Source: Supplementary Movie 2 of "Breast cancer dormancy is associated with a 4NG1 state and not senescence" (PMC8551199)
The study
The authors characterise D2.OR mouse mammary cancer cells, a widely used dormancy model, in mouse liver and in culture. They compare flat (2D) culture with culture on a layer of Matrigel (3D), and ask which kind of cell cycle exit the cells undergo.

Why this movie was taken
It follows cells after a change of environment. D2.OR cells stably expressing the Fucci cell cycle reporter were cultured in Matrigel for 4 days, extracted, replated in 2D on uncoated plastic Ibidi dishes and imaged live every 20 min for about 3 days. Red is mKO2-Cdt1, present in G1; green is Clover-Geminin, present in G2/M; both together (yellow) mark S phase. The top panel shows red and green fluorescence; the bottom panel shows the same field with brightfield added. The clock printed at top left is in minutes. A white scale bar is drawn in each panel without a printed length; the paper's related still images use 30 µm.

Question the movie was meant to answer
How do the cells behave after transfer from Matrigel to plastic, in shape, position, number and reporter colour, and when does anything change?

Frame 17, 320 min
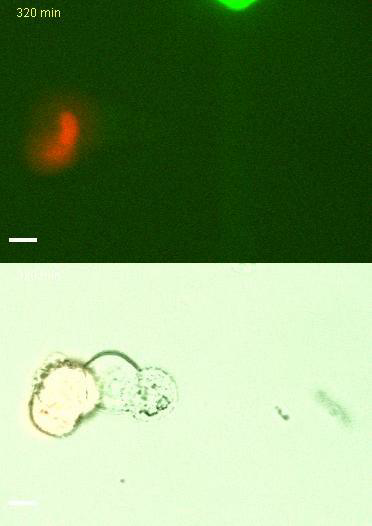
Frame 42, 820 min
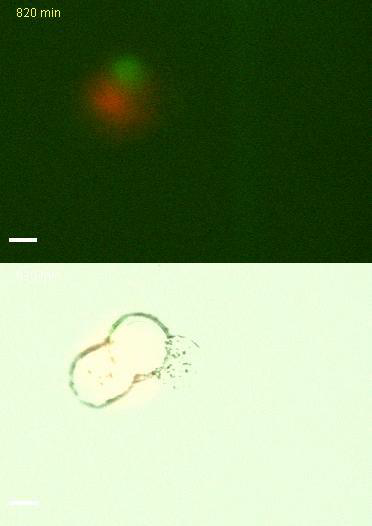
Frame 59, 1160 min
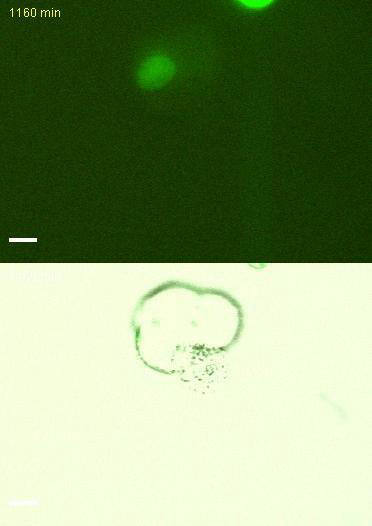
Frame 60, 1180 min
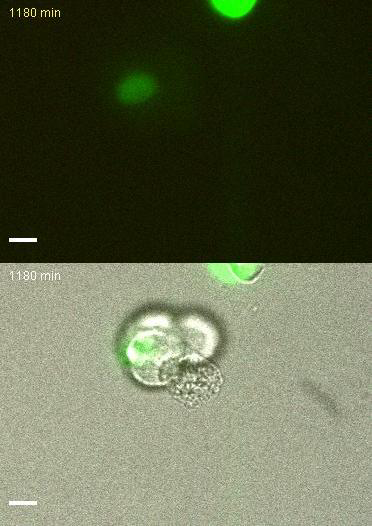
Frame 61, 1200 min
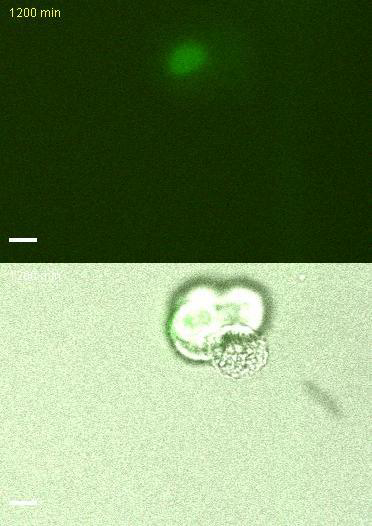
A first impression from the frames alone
Cells leave the Cdt1-positive state while still round and unattached, about 20 h before any lamella forms. Seen: Geminin appears from about 360-420 min and the cluster's Cdt1 is almost gone by 940-960 min. The cells are still rounded and rolling, and the first lamella-like margin comes only at about 2200 min. Known: normal adherent cells usually need integrin anchorage and spreading to pass G1/S, while anchorage-independent tumour cells may not. Inference: release from Matrigel, or cell-cell contact within the cluster, may lift the G1 block without spreading on stiff plastic. The 14-16 h delay resembles exit from G0. A loss of Cdt1-channel sensitivity is not fully excluded, because no unrelated Cdt1-positive cell was in view.

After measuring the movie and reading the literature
Dormant cancer cells restart cycling before they spread
In the one filmed cluster of dormant mouse breast cancer cells moved from a gel to plastic, the marker of the resting phase disappeared and the marker of the dividing phases rose while the cells were still round and moving about, roughly 20 hours before any cell visibly spread.

Untested first: there is no EdU, adhesion marker, suspended control, matched medium or second cluster, so what follows is an order of events in one cluster, not a cause.

D2.OR cells in Matrigel stop in a Cdt1-positive, G1-like state. The reader noticed that, after transfer to plastic, the reporter leaves this state long before any cell spreads. In 1 of 1 cluster, with 3 live reporter cells, I confirm that order.

The pale cell turns green first: separable at 420-440 min, it has a sharp green nucleus by 840 min. The two bright partners stay red for about 14 h, then both lose it: total red falls from 266k at 860 min to 33k at 960 min, floor about 24k. Part of the visible dimming is defocus; the integrated loss is not. On the partners' pixels, green corrected for bleed-through is about zero until 760 min and rises from 1.6 to 8.3 between 800 and 1000 min as red falls. A haze then grows on one side of the sharp nucleus, its ratio to the nuclear peak rising from 0.08 to 0.45, which scatter would not do. This fits entry into S/G2.

Some results go against a clean reading. The partners show no clear yellow stage before red falls, and their green is never a sharp nucleus before 2040 min. Two weak red nuclei appear by 2080 min, but a bright neighbour may have joined, so no division is proven.

The cells are round until about 1980 min; the first thin protrusion is at 2160-2200 min. The cluster moves 10-29 pixels per frame while debris hardly moves. 'Round' is seen; 'unattached' is not, since overexposed brightfield cannot show basal contacts. The interpretation is therefore partly supported. A medium change is not excluded, the pale cell may never have been arrested, and contact is a weak trigger because clustered cells arrest in Matrigel.

The paper reports reversal and a first division near 37 h, but shows only 0 and 66 h of this field. Nearest known: cycling cells enter S while kept round by drugs, but quiescent ones do not; checkpoint-defective cells pass G1/S in suspension; lobular breast cancer cells arrest there. What is left as new is the order in one cluster of D2.OR cells leaving a Matrigel-induced arrest: a modest new case of a known kind. The deciding test is non-adhesive replating in unchanged medium with EdU and integrin block.

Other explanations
(a) Channel sensitivity loss, bleaching or defocus as the sole cause of Cdt1 loss: about 5%. Against: integral falls after ~14 h without comparable loss, green rises on the same pixels, red is detected again by 2080 min. No unrelated Cdt1+ cell was in view, so a temporary fault is not formally excluded.
(b) Hidden adhesion before spreading: about 45-50%. For: brightfield is overlit (green channel 253-255 in many frames) and cannot show basal contacts. Against: steps of 10-29 px and no margin in the better exposed 1180 min frame, while the same rendering shows protrusions at 2160-2200. It would remove 'unattached', not 'round'.
(c) Serum or medium change contributes: about 35%. Gel medium is 2% horse serum with insulin, hydrocortisone and cholera toxin; routine culture is DMEM with 10% FBS; the passages read do not state the replating medium.
(d) Pale cell already in late G1/early S, or a weak expresser, at time 0: about 40%. Its Geminin is then no exit from arrest. Does not cover the two bright cells.
(e) Partner haze is blur or autofluorescence, so the partners lost Cdt1 without S entry: about 15-20%. Against: one-sided, ratio to nucleus rises fivefold, no red rise. For: no yellow stage, no sharp nucleus.
(f) Second green nucleus at 2060 min is a joining neighbour, not a partner: about 50%. This affects the division count, not the order claim.
Rivals overlap and do not sum to 100%.

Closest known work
Nearest: PMC3535415 (opened by passages). Cycling N2A and CHO cells kept round by actin drugs enter S and complete cycles without spreading; serum-stimulated quiescent cells under such drugs do not. Same: S entry in round cells. Differs: drugs, cycling cells, BrdU/EdU proof; its quiescent arm gave the opposite outcome.
PMC3741384 (opened by passages): cells with a defective G1 checkpoint progress in suspension and stall at cytokinesis until re-attachment. Same: G1/S without attachment. Differs: other cell lines, no dormancy release.
PMC9122823 (opened by passages): FUCCI mouse lobular breast cancer cells arrest in G0/G1 in suspension, the opposite outcome.
PMC8551199 (source, opened): same cells, reversibility and division time.
PMC4475050 (search listing only, not opened): prostate cells leave dormancy with cell contact and integrin clustering.
Left as new: only the order in one cluster of D2.OR cells leaving a Matrigel-induced Cdt1+ state, with reporter change before visible spreading. The Barkan D2.OR study cited by the source was not found by my searches and not read.

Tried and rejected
Channel gain or defocus as sole cause. Bleed-through as the source of partner green: corrected value is about zero until 760 min and rises only as red falls. Scatter from the sharp nucleus: one-sided haze with rising ratio. Stage drift as the cause of movement. Early lamella in the least clipped brightfield colour channel: none seen before ~2000 min, protrusion at 2160-2200 detected by the same rendering. Abandoned: counting the first division, because a bright neighbour (top rim at 1780, 1840 and 1920 min) may be the second green nucleus and the green budget does not decide.

